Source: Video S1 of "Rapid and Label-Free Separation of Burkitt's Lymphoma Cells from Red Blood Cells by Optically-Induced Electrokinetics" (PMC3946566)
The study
The authors use patterns of light as "virtual electrodes" in a chip to exert forces on two kinds of human cells: Raji cells (a Burkitt's lymphoma line) and red blood cells (RBCs) from volunteers. Light projected onto a photoconductive silicon layer makes it locally conductive; with an AC voltage across the chip, this creates a non-uniform electric field that can act on nearby cells.

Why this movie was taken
It tests the method on a mixture of about 1 Raji cell per 10 RBCs, in a low-conductivity sugar solution. Microscope view, no fluorescent marker; the cells are unlabelled. The model treats Raji cells as spheres of 6 µm radius and RBCs as flattened discs of 3.5 µm radius. The bright yellow-green bars are projected light: a 25 µm wide line, set to move left to right at 12 µm/s, and a stationary 15 µm wide line. The voltage is 20 Vpp at 50 kHz; the paper describes an initial period without voltage, but the switch-on time in this file is not stated. No clock or scale bar is visible in the two frames seen; the line widths can serve as scale.

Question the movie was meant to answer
How do the two cell types behave around the moving and stationary light lines, and do they differ?

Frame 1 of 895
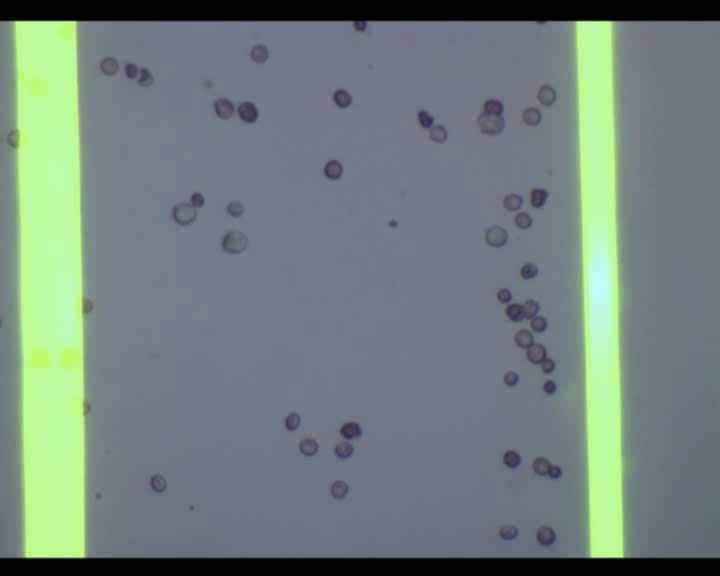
The system is a mixture of two human cell types that differ in size, shape and surface. Raji cells are nucleated lymphoma cells, in related lymphoid cells often with a folded or microvillous surface. Red cells are smaller discs without a nucleus, packed with haemoglobin. In both, the thin lipid membrane insulates a conductive, ion-rich cytoplasm. In an AC field, charge builds up across that membrane and polarises the cell, and a non-uniform field then pulls it toward or pushes it away from strong-field regions, depending on whether it polarises more or less than the medium. At 50 kHz in low-conductivity sugar, membrane capacitance and radius should largely set that response, so the experiment probes whether these differences make the cells move differently around the light lines.

Judged against the line widths, the few large, pale, round cells, about 10 µm across, are probably Raji; the numerous smaller cells, about 7–8 µm, are probably red cells. Some dark, irregular ones may be crenated, tilted or overlapping. Cells lie scattered or in loose groups, several beside the stationary line, and a few overlap the wide line's edge. One frame cannot show whether voltage is on; that grouping could reflect loading or earlier forces. No sorting by type is evident yet.

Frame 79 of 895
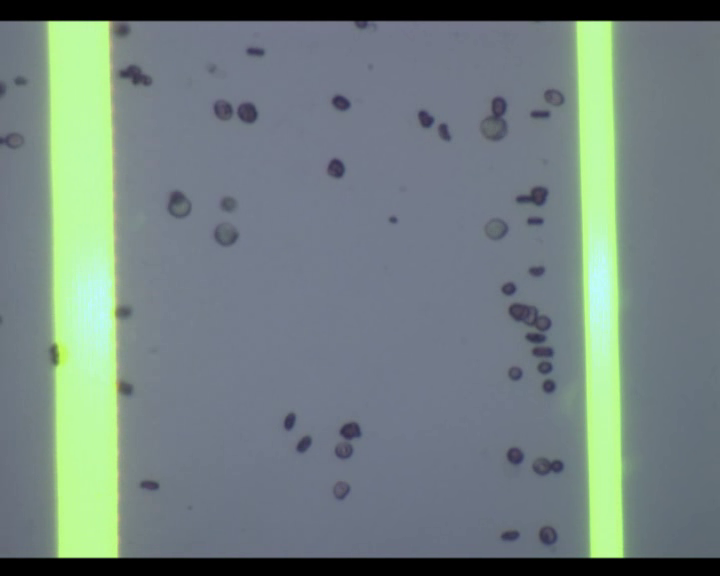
The red cells have begun responding to an electric field. Every cell was almost still at first; at about frame 55 discs began turning and cells around the wide line began shifting, a few frames before that line itself started to advance. The moving light therefore did not trigger the response, and the voltage probably came on at about frame 55. Many red cells, seen face-on before, now stand edge-on as short rods, often lying across the line direction beside the lines. Induced charge on a flattened cell probably produces a torque that aligns its broad plane with the field. The round Raji cells show no such turning, as expected of near-spheres; some dark, rounder small cells also change little, perhaps swollen or crenated red cells.

Cells lying over the wide line, probably red cells, leave it on both sides, and several stay just ahead of its advancing edge. This suggests negative dielectrophoresis: the insulating membrane makes them polarise less than the medium, so strong field repels them. In a similar light-patterned chip, white blood cells in sucrose are also repelled at 50 kHz (PMC3540069). The Raji cells, farther away, shift only a few micrometres, so their response remains unclear. The grouping beside the stationary line predates this response.

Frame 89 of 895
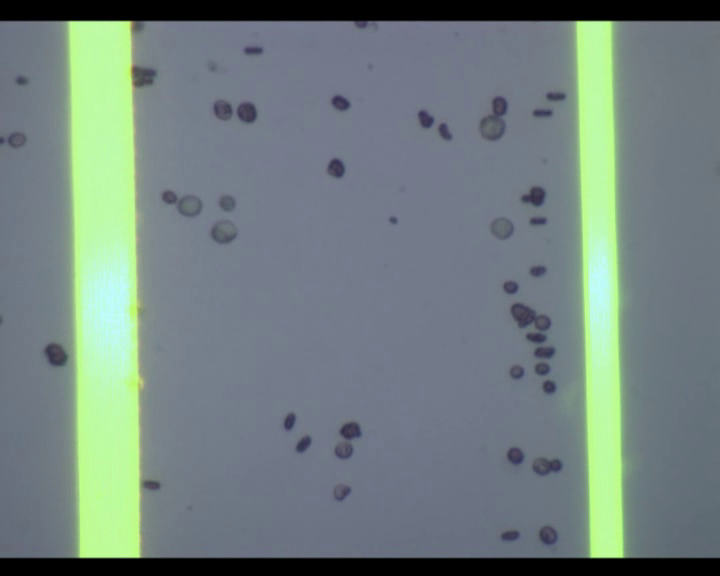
The wide line is beginning to outrun some red cells, so their repulsion is too weak, at this speed, to keep them clear of it. Two blurred small cells, probably red cells slightly above focus, move forward but lag and are nearly covered by its advancing edge. Drag probably limits them, and the field may also lift them. An edge-on disc further along barely moves as the gap closes, suggesting a short-range force.

Meanwhile a Raji cell separates from the small cell overlapping it: the Raji shifts about 4 µm ahead of the line, while its partner slips slightly back toward it. That could reflect stronger repulsion of the larger cell, but repulsion between their induced dipoles is also possible; another Raji drifts toward the stationary line.

More red cells align: a disc beside that line turns edge-on, and a clump at the moving edge rearranges into parallel rods. The dark clump behind the moving line stays still, so its emergence now reflects the line's departure rather than ejection.

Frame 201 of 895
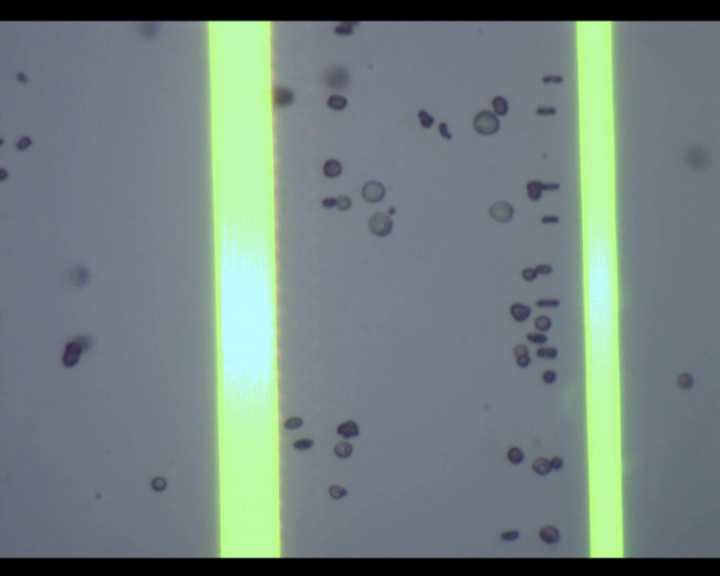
The Raji cells now show the stronger response: two retreat about 63–74 µm while the line advances about 56 µm and then halts. Both stay clear of its edge, and one overtakes a smaller pale disc, probably a red cell, that had been ahead of it. This agrees with negative dielectrophoresis, whose force rises with cell volume, faster than drag. They creep on after the halt and separate along the line, perhaps through dipole repulsion.

Red cells vary. A dark one trails the Raji pair, but two tilted discs barely translate as the edge nears, perhaps because they adhere to the surface; they mainly turn edge-on. The two blurred cells are overrun and emerge behind, still out of focus and drifting backward. Another neighbouring pair meets the edge farther along: one cell springs ahead blurred as the edge reaches it, and the other, fully covered, comes out in front during the halt, also blurred. Blurring in both directions suggests lift; with planar electrodes, repelled cells also rise (PMC3988152). An overrun rod emerges round, about 6.3 µm across against about 7 µm face-on before. It may simply have turned back, but the smaller outline also fits a disc that rounded up.

Beside the stationary line, edge-on discs edge about 3–5 µm closer, while the Raji stay farther out. Pure repulsion does not explain that approach; fluid flow or neighbour interactions may contribute.

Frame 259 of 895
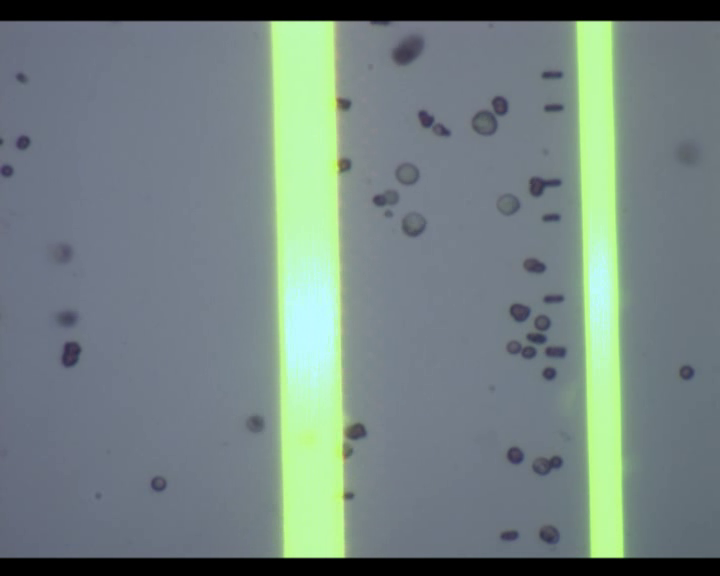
The moving line pushes cells again after a short pause, and distance matters as well as cell type. The Raji pair hardly moves at first, then nearly matches the line as their gap narrows from about 40 to 28 µm, as expected of repulsion that strengthens nearer the edge. A closer pair of small cells, probably red cells, travels farther, about 20 µm against 13 µm, so being outpaced is not a fixed property of red cells.

Others in focus move only a few micrometres and meet the edge. The two tilted discs are overrun; one lingers over the line, then leaves quickly from its trailing side, rounder and blurred. Repulsion from both edges probably traps then expels it, with lift, so permanent adhesion now seems unlikely.

Two blurred cells ahead, one initially at the edge, travel even during the pause and converge until they overlap. Low drag away from the surface, flow and dipole attraction may contribute. Rods still creep toward the stationary line.

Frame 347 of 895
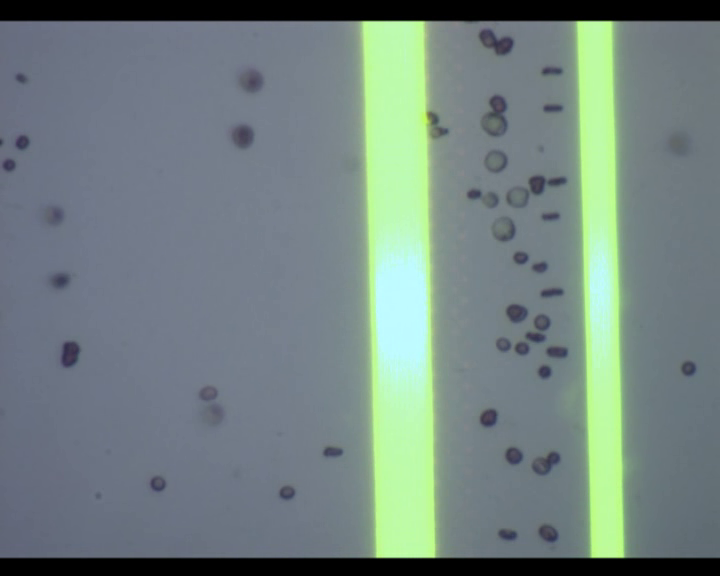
The Raji pair now reaches a steady balance between dielectrophoretic push and drag: both cells advance about 36 µm, matching the line and holding their roughly 28 µm gap. They join two Raji that shift only about 4 µm, and all four gather near midway between the lines, probably where the opposing repulsions and the field are weakest. The pair again spreads along the line, consistent with dipole repulsion.

Red cells diverge at the edge. A dark one there shoots ahead, outrunning the line, then slows, while several are overrun. Two of these leave backward about 30 µm, blurred and decelerating, so the force fades quickly with distance; a rod hardly moves, and two small cells stay put until the edge reaches them. Starting position and surface contact probably decide each outcome.

The overlapping blurred pair ahead resolves into two touching, focused cells, suggesting resettling. Far behind, two blurred cells drift along the line beside a stationary in-focus clump, favouring gentle flow above the surface.

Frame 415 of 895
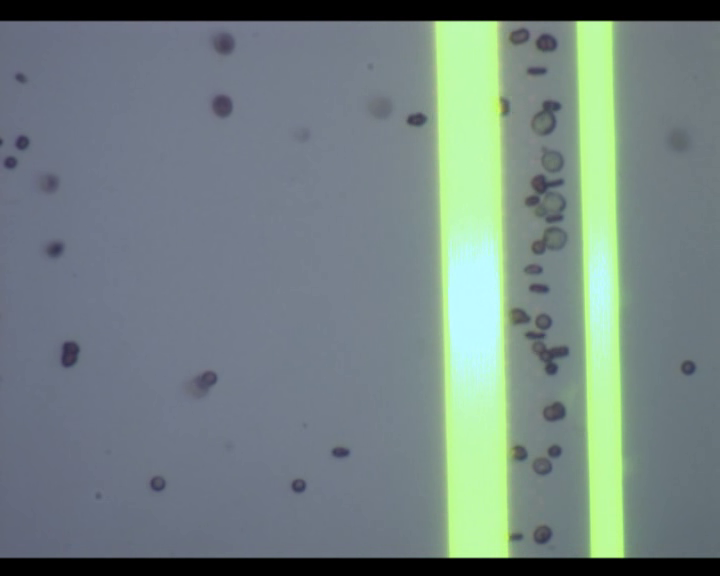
The Raji cells are being squeezed between two repelling barriers. As the line advances about 30 µm, with a brief halt, all four move roughly 15–24 µm and form a column along the lines, nearer the stationary one. They creep on during the halt, then their gap to the moving edge shrinks below 20 µm. The narrower line may repel less strongly, or drag may delay re-centring.

Neighbours in similar fields respond differently: a red cell touching a Raji advances only about 3 µm, loses its partner and meets the edge. Yet a dark, apparently double red-cell cluster leaps about 13 µm during the halt, so some red cells or clusters can outrun the line.

Of two overrun cells, one emerges in focus and lingers at the trailing edge; the other leaves farther, blurred, again suggesting lift. Two rods that had crept toward the stationary line now retreat about 5 µm, so its pull was not fixed; the moving line probably reshapes the field or flow. Red cells in its wake drift forward 3–5 µm, which pure repulsion does not explain.

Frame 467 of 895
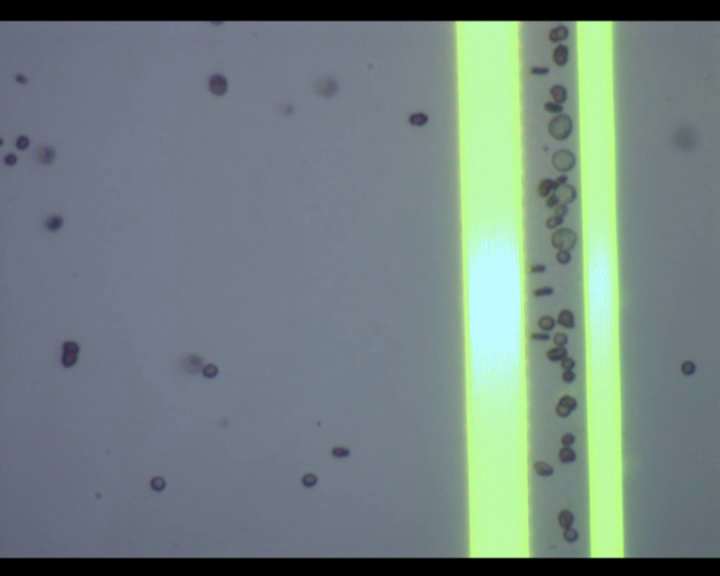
The squeeze now separates red cells by shape or grouping, while the Raji settle close to the stationary line. Dark, rounder red cells or clusters leap roughly 12–16 µm when the moving edge reaches them, one during a halt, and join the Raji column. Thin edge-on rods and some pale discs shift only 1–3 µm and remain near the moving edge. Alignment with the field probably lowers a disc's induced dipole, weakening its repulsion; surface contact may add drag.

The Raji advance 4–7 µm, ending about 2–3 µm from the stationary line but 11–12 µm from the moving one. They do not re-centre during a longer halt, which favours weaker repulsion from the narrower line over the delayed re-centring I suggested.

One rod slips under the moving edge; probably the same cell then emerges forward, blurred, and refocuses in the column, as another overrun cell did ahead of this line earlier. Far behind, several blurred cells keep drifting along the line past a still clump, consistent with flow.

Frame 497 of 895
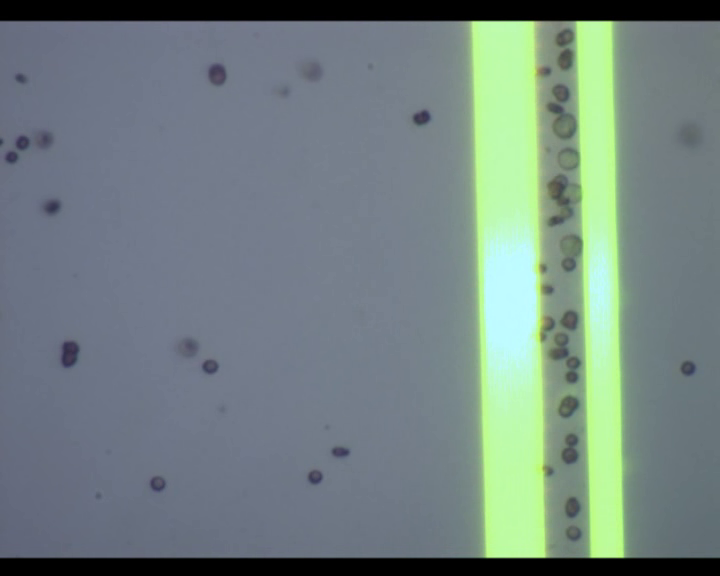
The Raji cells are now pressed right against the stationary barrier. As the moving line advances about 5 µm in small steps, all four shift about 2–3 µm further. They are almost at the narrower line's edge, with the nearest two appearing to touch it, though glare hides the exact boundary, while about 6–8 µm still separates them from the moving edge. This uneven balance further supports stronger repulsion from the wider line.

Most dark or round red cells also edge forward, mostly 1–3 µm. Thin rods and a pale face-on disc barely keep up, and the moving edge starts to cover them; a tilted disc turns more edge-on before being partly hidden. None has yet been expelled. Near the end of the column, two touching red cells separate along the line, perhaps by dipole repulsion.

Behind the line, blurred cells drift the same way by about 6–9 µm, a nearly focused cell moves about 4 µm, and a focused clump stays still. That gradient fits flow slowing toward the surface.

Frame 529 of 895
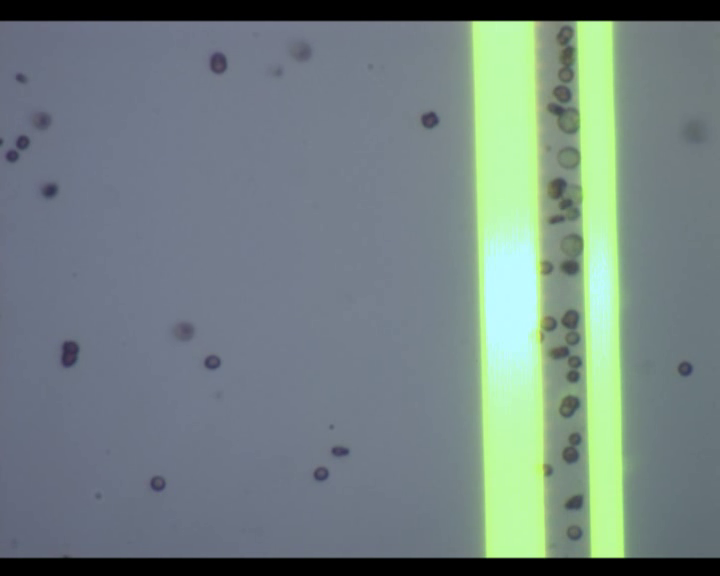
Both light lines now hold still, and the trapped mixture relaxes toward balance. The Raji cells are nearly settled: three barely move, and one shifts about 3 µm toward the narrower line. Several red cells had lagged, but two at the wide line's edge now cross about 9 µm into the gap. One joins the column; the other also moves about 9 µm along the line until it overlaps a neighbour. Repulsion from the edge probably drives their escape. The overlap suggests attraction between vertically offset induced dipoles, though flow could contribute. A rod and two partly hidden red cells stay put, so their force is weak or surface drag is high.

Outside the gap, some focused red cells creep 1–3 µm toward the lines, while blurred cells on both sides move away by up to about 5 µm, as well as along the lines. That opposition suggests circulating flow, inward near the surface and outward above it, perhaps driven electrically or by heating. It may explain the earlier approaches that repulsion could not.

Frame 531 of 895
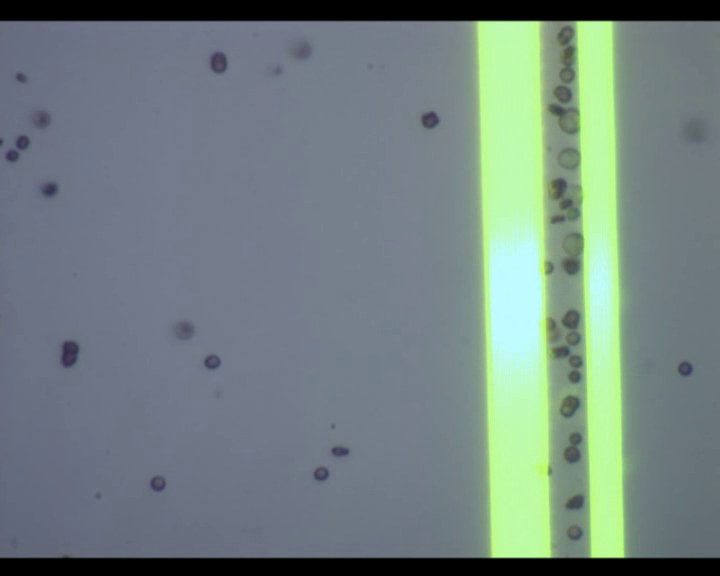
The red cells at the wide line's edge separate into those that escape and those that are overrun as the line steps forward again, by about 2 µm. One red cell, mostly hidden under the edge before, probably reappears ahead of it, blurred and about 6 µm further on, beside a neighbour that has hardly moved. That fits repulsion from the strong field at the edge throwing it both forward and upward, away from surface drag. At least three others, also at the edge, advance less than 1 µm and are more deeply covered.

The escaping cell had been one of those lagging during the halt, so its immobility was not fixed weakness or adhesion; a small shift of the edge probably changed the force on it. The Raji and most of the column move less than 1 µm, leaving about 7 µm between the nearest Raji and the wide line. The brief interval may simply be too short for them to respond, or the narrower line may be holding them back.

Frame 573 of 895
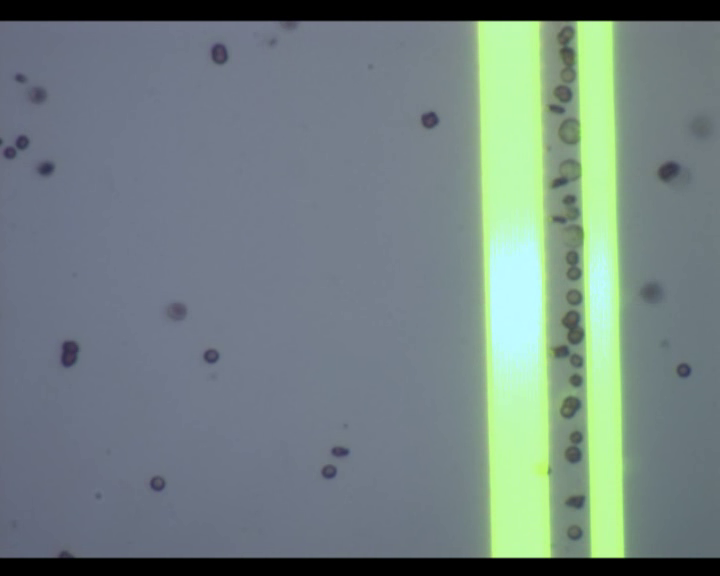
The Raji cells are losing a member: the squeeze is no longer a stable balance, contrary to my "nearly settled", although both lines hold still. First the Raji on either side of one member slide along the line toward it, by about 8 and 4 µm, while a dark red cell slides over it. That Raji then disappears from the column. The dark cell with a pale, blurred partner, probably that Raji, emerges beyond the narrow line and travels about 45 µm in all. A second red cell leaves a stacked pair and crosses nearby. Both groups cross quickly and then slow. The dark cell refocuses, while the other red cell stays blurred.

The neighbours closed in before the Raji left, so they were not simply filling a vacancy. It had probably begun to rise, so that it repelled them less, or their crowding helped to squeeze it out. Repulsion from the wide line probably finished lifting these cells over the barrier, where its field weakens with height; its far edge then pushed them on. Two red cells leave the wide line's edge abruptly and join the column, about 10 µm away, whereas two rods stay put. Outside, blurred cells keep drifting, consistent with flow.

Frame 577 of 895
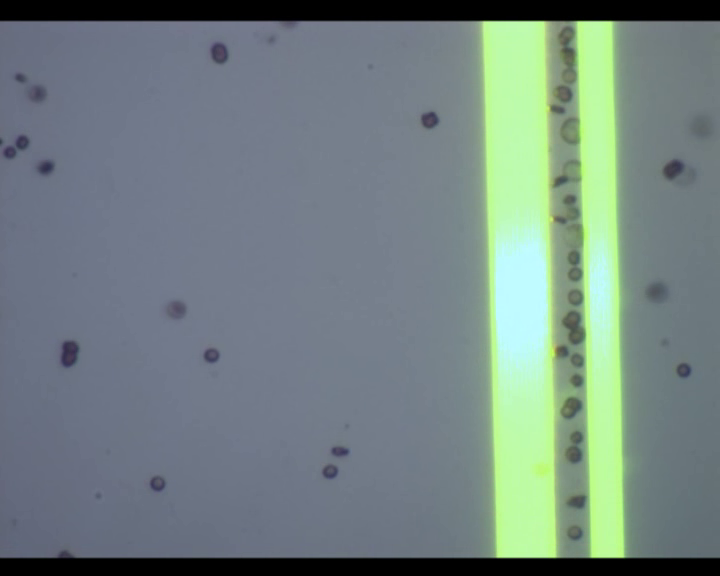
The Raji cells are squeezed more tightly as the wide line steps forward again by about 2.5 µm, but the three left in the column shift less than 1 µm. Their clearance from the moving edge shrinks from about 7 to 5 µm. They already lie against the narrow line, so its repulsion probably opposes further motion, although the interval may be too short for them to respond. No further Raji escapes.

The red cells already in the column also move 1 µm or less. Those lagging at the wide line barely translate: its edge now touches or covers the rear of two rods and a dark cell, while one nearly hidden cell disappears beneath it.

Beyond the narrow line, the dark cell and its pale partner travel together about 2 µm farther away, as does the blurred red cell, while a focused red cell nearby stays still. Residual repulsion may contribute, but outward flow above the surface would explain that contrast.

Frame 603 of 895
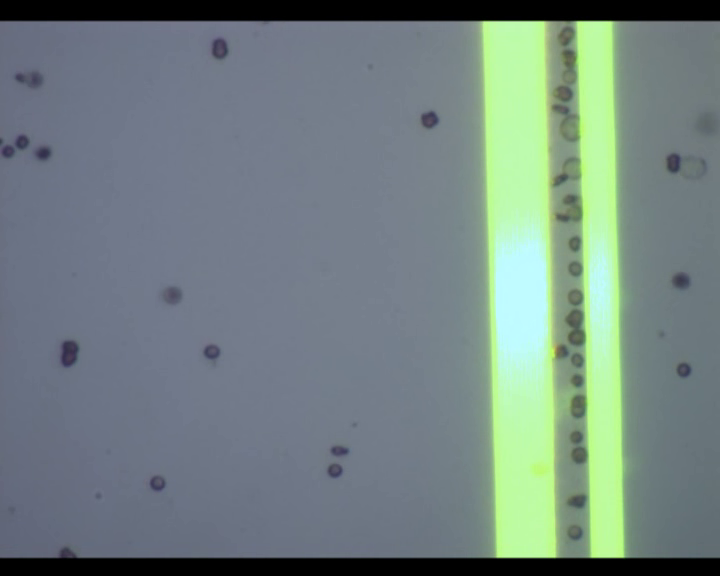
A second Raji cell gives way under the squeeze, even though both lines are still. Already fainter than its neighbours, it slides onto the narrow line's edge early in the interval. A faint shadow, probably this cell, then creeps about 9 µm along that edge until it overlaps a small pale cell; it has not emerged beyond. The narrow line therefore restrains these cells less securely than I suggested, and the fading suggests that the cell is rising. Two red cells creep about 6 and 2 µm along the line into the vacancy, as expected if repulsion between neighbours had held them apart.

The Raji that escaped earlier now refocuses as a crisp but pale, roughly 10 µm outline, which supports its identity and the idea that it was lifted across and is settling. Its dark companion turns, and the two change from overlapping to side by side. The blurred red cell also sharpens, drifting outward steadily by about 10 µm.

In the gap, a stacked red-cell pair aligns along the line, and two lagging rods move up to 2 µm off the wide edge, so they were not permanently stuck.

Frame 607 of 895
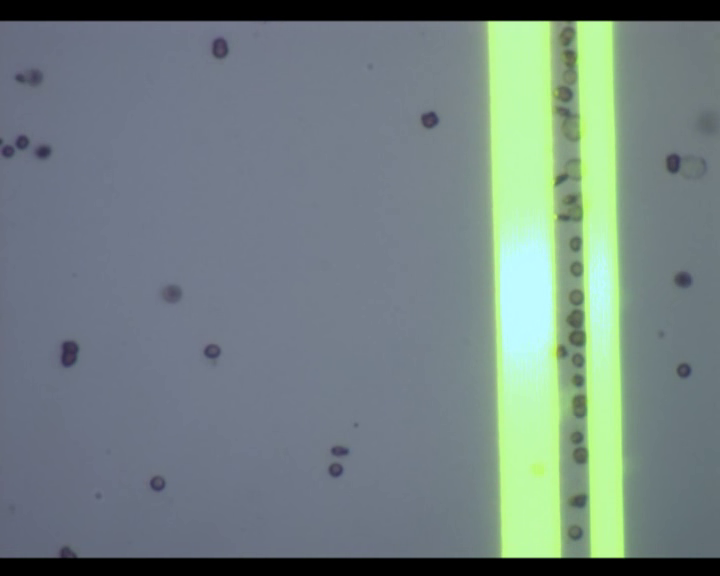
The wide line steps forward by about 2 µm, narrowing the corridor to about 10–11 µm, roughly one Raji diameter. The two Raji still clearly visible in the column shift less than 1 µm, so their clearance from the advancing edge falls to roughly 3–4 µm. The narrow line's opposing repulsion probably holds them, though the interval may be too short to show their full response. The Raji last seen at that line's edge is still only a faint shadow there and has not emerged beyond it.

Red cells already in the column likewise advance under 1 µm, keeping their order and spacing. Among the laggards, one rod nearest a Raji moves about 1 µm with the edge, but the other rods hardly translate and are met by it, and a dark cell is covered further. That again fits weak net force or surface drag on these cells.

Beyond the barrier, the escaped Raji and its partner stay put, while the slightly blurred red cell drifts outward by about 0.6 µm, too little to add to the flow argument.

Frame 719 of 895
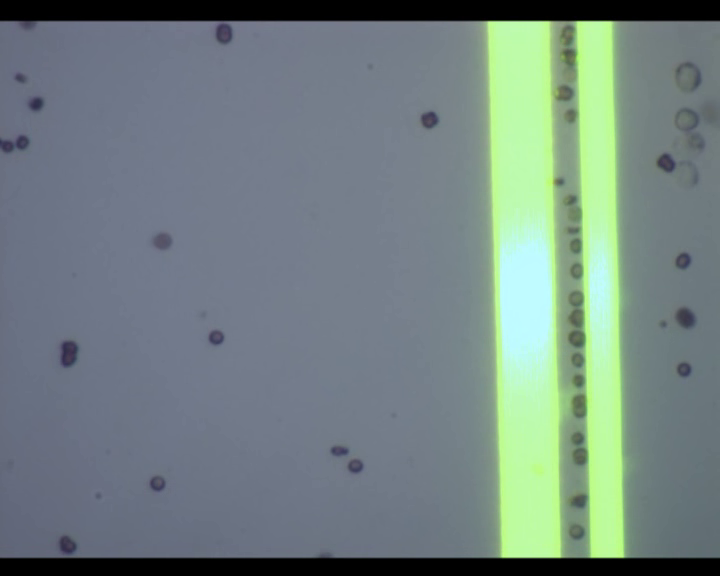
The Raji cells have now lost the corridor: the last two clearly visible ones go over the narrow barrier although both lines hold still, so it did not hold them as I suggested. They slip onto the line early on, emerge blurred beyond it, then slow and refocus as roughly 10 µm outlines, about 45 µm from where they started. This probably repeats the earlier lift over a field that weakens with height, followed by a push from the far edge and settling. The shadow at the line's edge crosses with them, emerges as a third blurred cell, passes behind the dark red cell and settles as a smaller, mottled one. It is therefore probably the Raji that gave way before, now altered, so all four have crossed.

A red cell does the same, later: half-covered at the wide edge, it crosses the column and the narrow line as a blur, then begins to refocus beyond. Most other red cells stay in file. Two rods move 3–6 µm into the vacated space, one turning rounder, while a third stays at the edge. A red cell trapped under the wide line stays put but casts a steadily weaker shadow, so it may be losing haemoglobin.

Far behind, a blurred cell drifts about 20 µm past a still clump, again suggesting flow.

